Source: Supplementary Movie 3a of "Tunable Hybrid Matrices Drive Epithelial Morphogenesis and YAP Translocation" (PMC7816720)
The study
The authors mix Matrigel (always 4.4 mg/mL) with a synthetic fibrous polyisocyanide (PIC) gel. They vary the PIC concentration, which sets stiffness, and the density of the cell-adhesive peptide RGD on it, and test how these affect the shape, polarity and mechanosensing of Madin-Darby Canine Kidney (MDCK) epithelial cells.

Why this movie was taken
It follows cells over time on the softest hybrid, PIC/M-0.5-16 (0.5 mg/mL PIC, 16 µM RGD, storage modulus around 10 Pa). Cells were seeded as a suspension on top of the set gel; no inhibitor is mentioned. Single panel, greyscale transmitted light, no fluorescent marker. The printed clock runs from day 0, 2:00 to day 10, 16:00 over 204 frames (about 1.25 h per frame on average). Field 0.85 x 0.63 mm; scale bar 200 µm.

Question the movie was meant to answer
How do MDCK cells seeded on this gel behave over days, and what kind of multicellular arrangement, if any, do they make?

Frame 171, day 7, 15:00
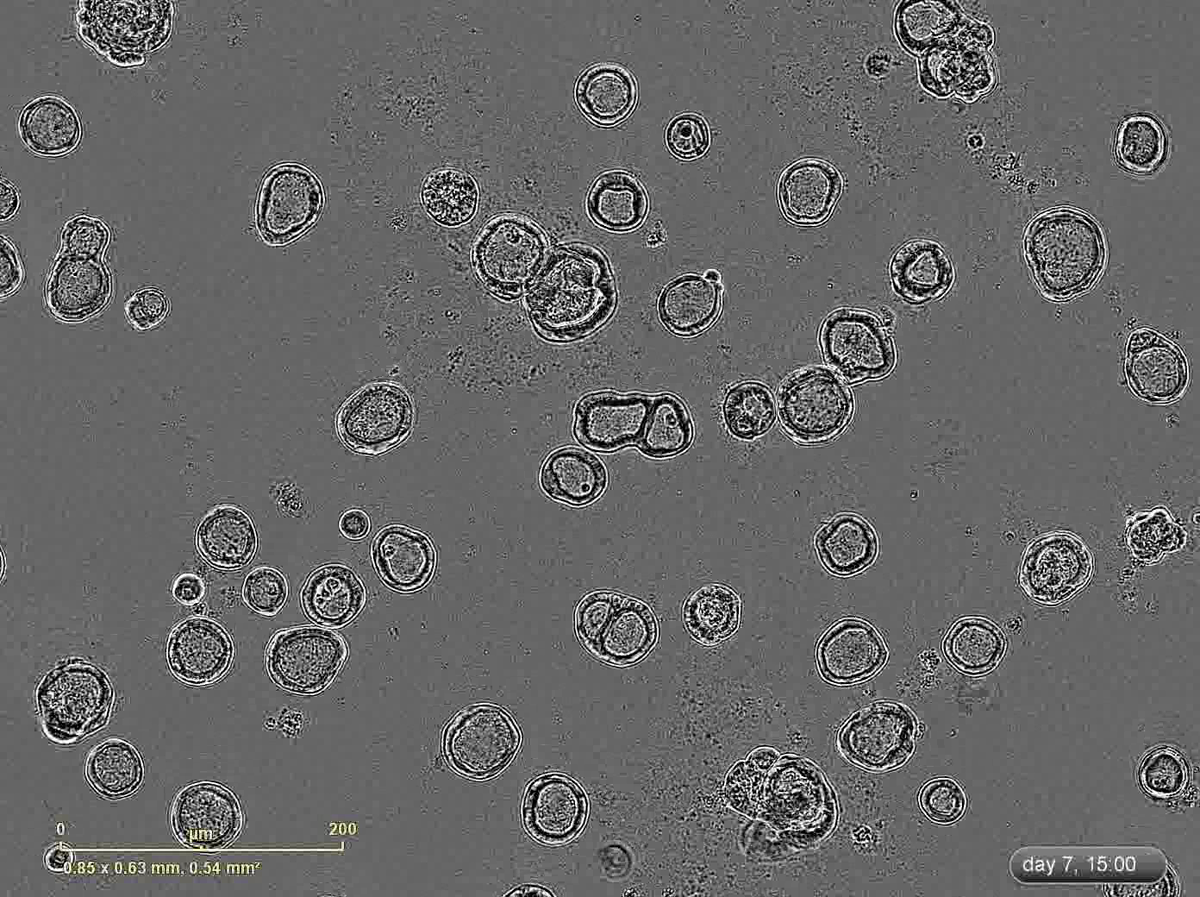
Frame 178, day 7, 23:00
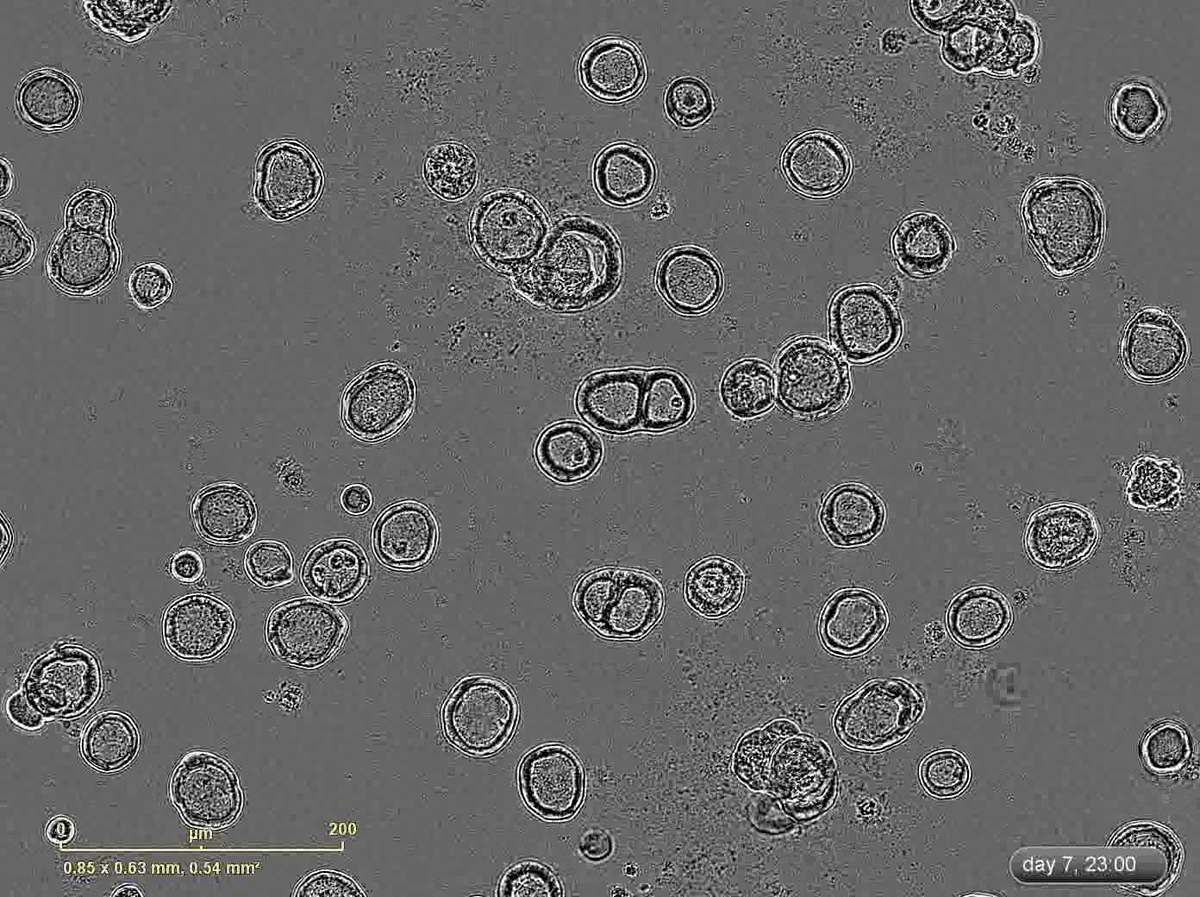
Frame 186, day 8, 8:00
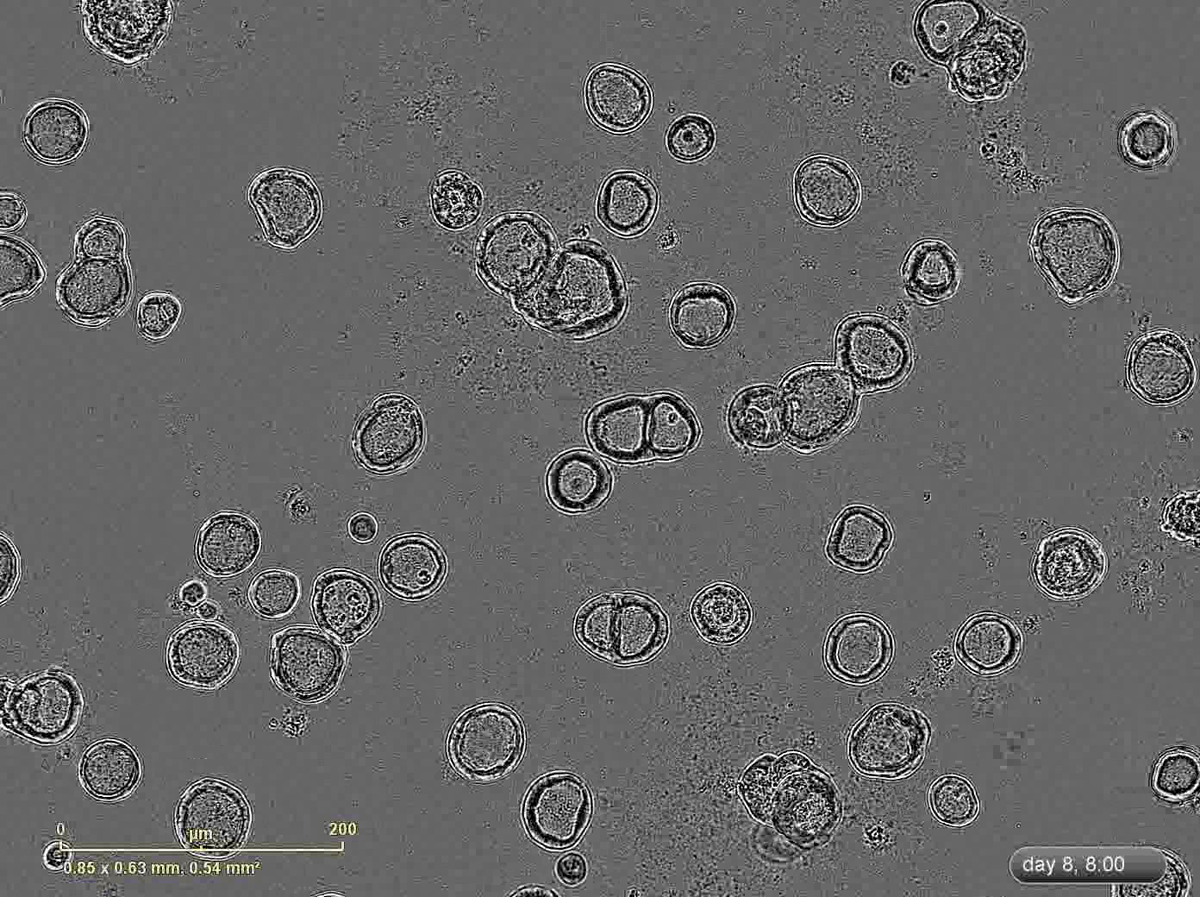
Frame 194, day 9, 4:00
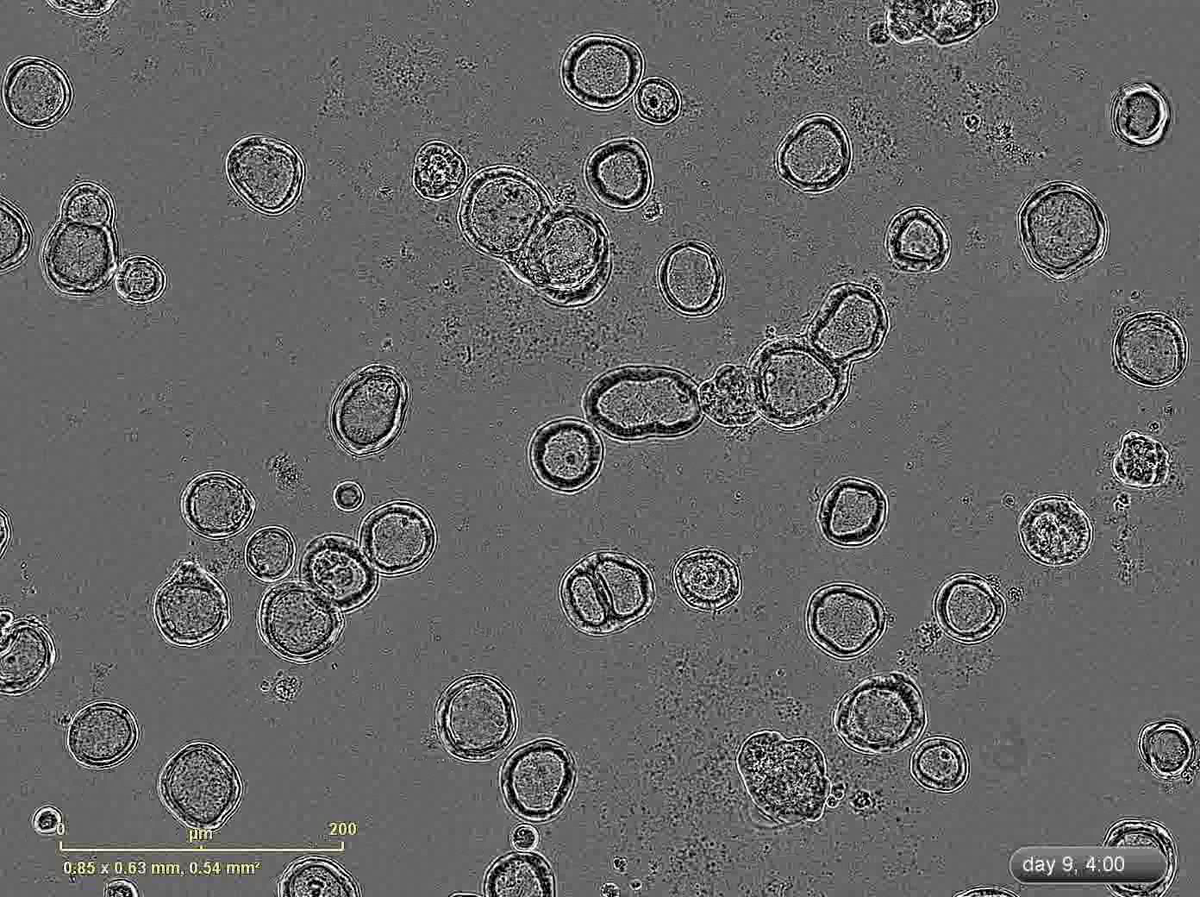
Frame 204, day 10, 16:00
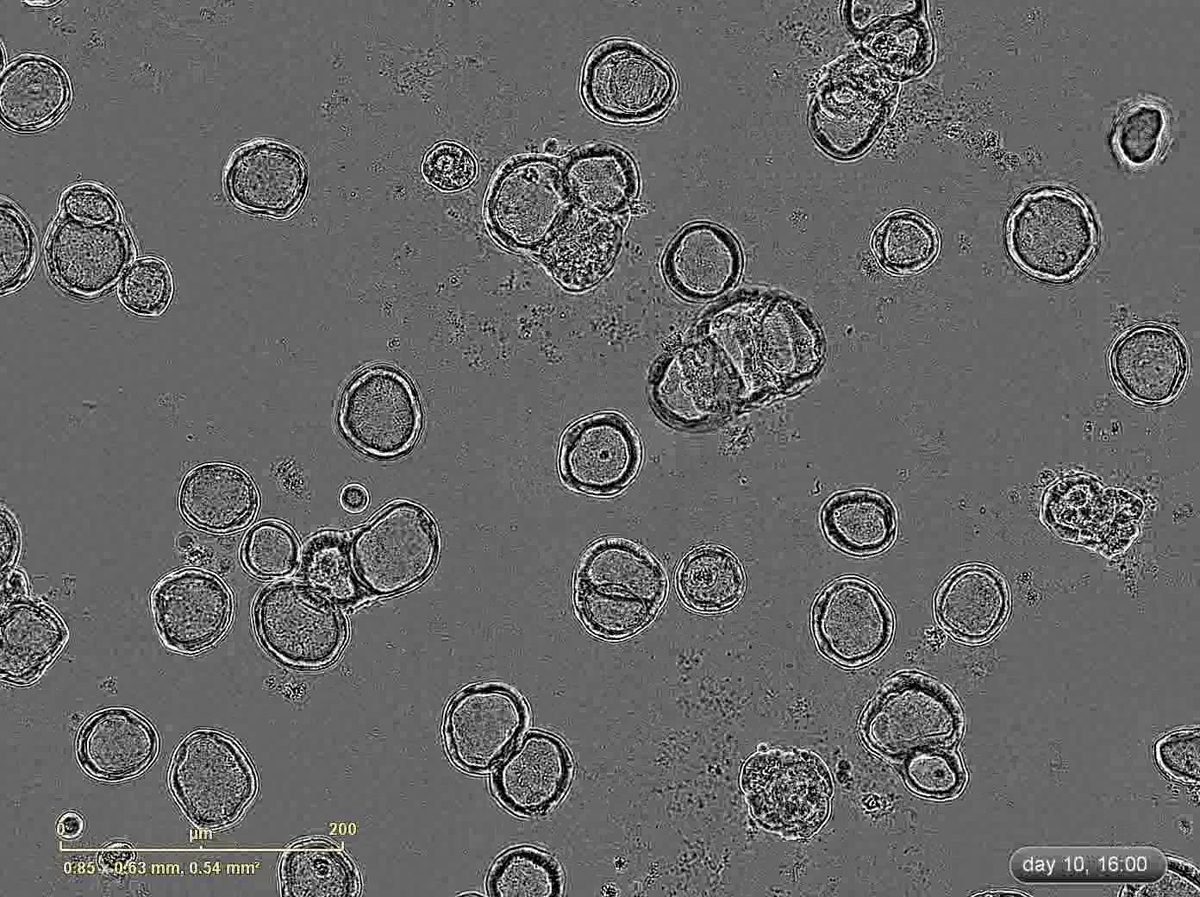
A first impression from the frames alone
Abrupt two-step fusion: days of contact, then outer joining in hours, a long-lived septum, and sudden septum loss. Frames: the pair touches from about day 4 and is still two round bodies at frame 163. At frame 169 the left member is elongated and the right one is triangular. By frame 171 they share an outline with a flat septum. The notes place septum loss between day 8 18:00 and 21:00, and frame 192 shows one elongated compartment. Knowledge: luminal pressure has been linked to lumen fusion in other MDCK cysts. Inference: two separate barriers act here, one outside (perhaps basement membrane) and one between lumens, and each fails abruptly. The shape change just before joining suggests active deformation toward the partner and not only passive adhesion.

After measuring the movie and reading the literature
Two touching kidney cysts merge in two steps
In one pair of hollow kidney-cell balls that had touched for days, the outer walls joined within about 4 hours, a wall between the two cavities lasted just over a day, and that wall was then lost within a single 3-hour gap between images; the other cysts followed did not repeat this abrupt sequence.

What cannot be tested comes first: the movie is one plane of transmitted light, so basement membrane, junctions, pressure and true 3D shape are unknown, and the moment of septum loss falls in a 3-hour gap. The claim that outer joining is generally abrupt was tested on a second pair and failed.

The reader's central pair is nevertheless real and clear. Two hollow MDCK cysts touch from about day 4 and stay round. Their shared neck is steady at 28-35 um for 19 hours, then widens from 35 to 46 um in 4 hours on day 7 and creeps to 55 um. Meanwhile the left lumen stretches, aspect ratio 1.1 to 1.9, and relaxes with little change in area. A partition separates the lumens in every frame for 27 hours. It is whole at day 8 18:00 and gone at 21:00, leaving one lumen of about the summed area. A neighbouring cyst's partition stays sharp in the same frames, so this is not focus loss, and the partition had not thinned.

The full sequence was seen in 1 of 2 touching pairs measured. In the other, at the left edge, the neck grew gradually over about 26 hours, one outer outline appears by eye at about frames 138-142, and the partition is still there over 4 days later. Of four partitions followed, one was lost within 3 hours, one moved aside and vanished over about 8 hours, and two lasted to the end. A third cyst resting on the central pair did not join it by frame 195, although its contact widened to about 30-35 um; neck width alone therefore does not prove joining.

So two separable stages are supported for this pair, but 'each fails abruptly' is not general even within this field. Abruptness is also tempered here by an earlier widening near frame 147 and by lumens drawing closer the day before. Basement membrane as the outer barrier and pressure as the inner trigger are inference; neither lumen swelled before the septum went. Active reaching cannot be separated from adhesion pulling the walls flat.

The source paper does not report fusion in the text read, though Fig 2e shows a two-lumen cyst with a partition; Figs 3, 4 and 6 add nothing on its fate. The sequence is known: airway organoids form a shared envelope and an interfacial disk that later disintegrates, and MDCK lumens fuse by breaking junctions. What is left is hour-scale timing of one MDCK event.

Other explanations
(a) Overlap in depth, with no shared epithelium: about 7%. Against: continuous outline, straight partition, mutual flattening, then one lumen of about the summed area. Needs z data, which do not exist here.
(b) Septum still present but out of focus or tilted after f190: about 5%. Against: absent in f191-195; neighbouring septum stays sharp.
(c) Gradual septum thinning crossing a visibility limit: about 10%. Against: no thinning at f171-190. For: a hole growing out of plane, or inside the 3 h gap, would be missed.
(d) Septum swept aside as one lumen shrinks: about 10% here. For: another cyst does this at f141-149. Against: both lumens stay roughly stable to f190.
(e) Outer joining is generally gradual and the central pair only looks abrupt because a slowly growing contact ended in a quick rounding: about 25%. For: pair E is gradual, and the central pair's lumen gap shrank over the preceding day. Against: 19 h plateau, then about 10 um in 4 h.
(f) Active reaching versus passive adhesion: undecidable.
(g) Frame splice or clock error: about 1%; the clock runs on and the same cysts remain recognisable.

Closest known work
NEAREST: PMC8097322 (opened), Adv Sci 2021, mouse airway organoids. SAME: contacting cysts form a shared envelope and a dumbbell with a flat interfacial disk, which later disintegrates so the lumens connect; a physical model is given; fusion is rarer in Matrigel. DIFFERENT: patterned floating aggregates, disk loss in days to weeks, polarity often disturbed. LEFT AS NEW: only an hour-scale timing of the same sequence in one pair of MDCK cysts on a soft hybrid gel.
PMC12238380 (opened), Nat Commun 2025. SAME: MDCK lumens touch, then fuse by breaking the junctions between them, over about 60 h in the example; pressure about 65 Pa. DIFFERENT: lumens inside one microwell cyst; one lumen grows and the other shrinks first, which is not seen here.
PMC7903752 (opened), BMC Biol 2021. SAME: live organoid fusion through an opening between lumens; some touching organoids do not fuse. DIFFERENT: other tissues, no long-lived septum in the passages read.
PMC8358442 (opened). SAME: a basement-membrane coat blocks coalescence of ovarian-cancer spheroids; collagenase partly restores it, though coalescence stayed uncommon. DIFFERENT: cancer cells in suspension, no septum stage in the passages read.

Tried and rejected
Whole-object segmentation merged the pair with neighbours and was discarded. The first lumen segmentation and the outside-in neck measure were noisy; lumen values come from the improved version in a check, neck values from the filled-mask method of a check, checked by eye. The septum-width column of a check is unreliable and was not used. Focus loss as the cause of septum loss was tested and rejected. The claim that the abrupt outer step repeats was tested on pair E and came out against; the third cyst, used as a negative case, showed that the neck measure also widens for contacts that look unjoined. The right-hand chain is too crowded and sparsely sampled to score at f196-204.

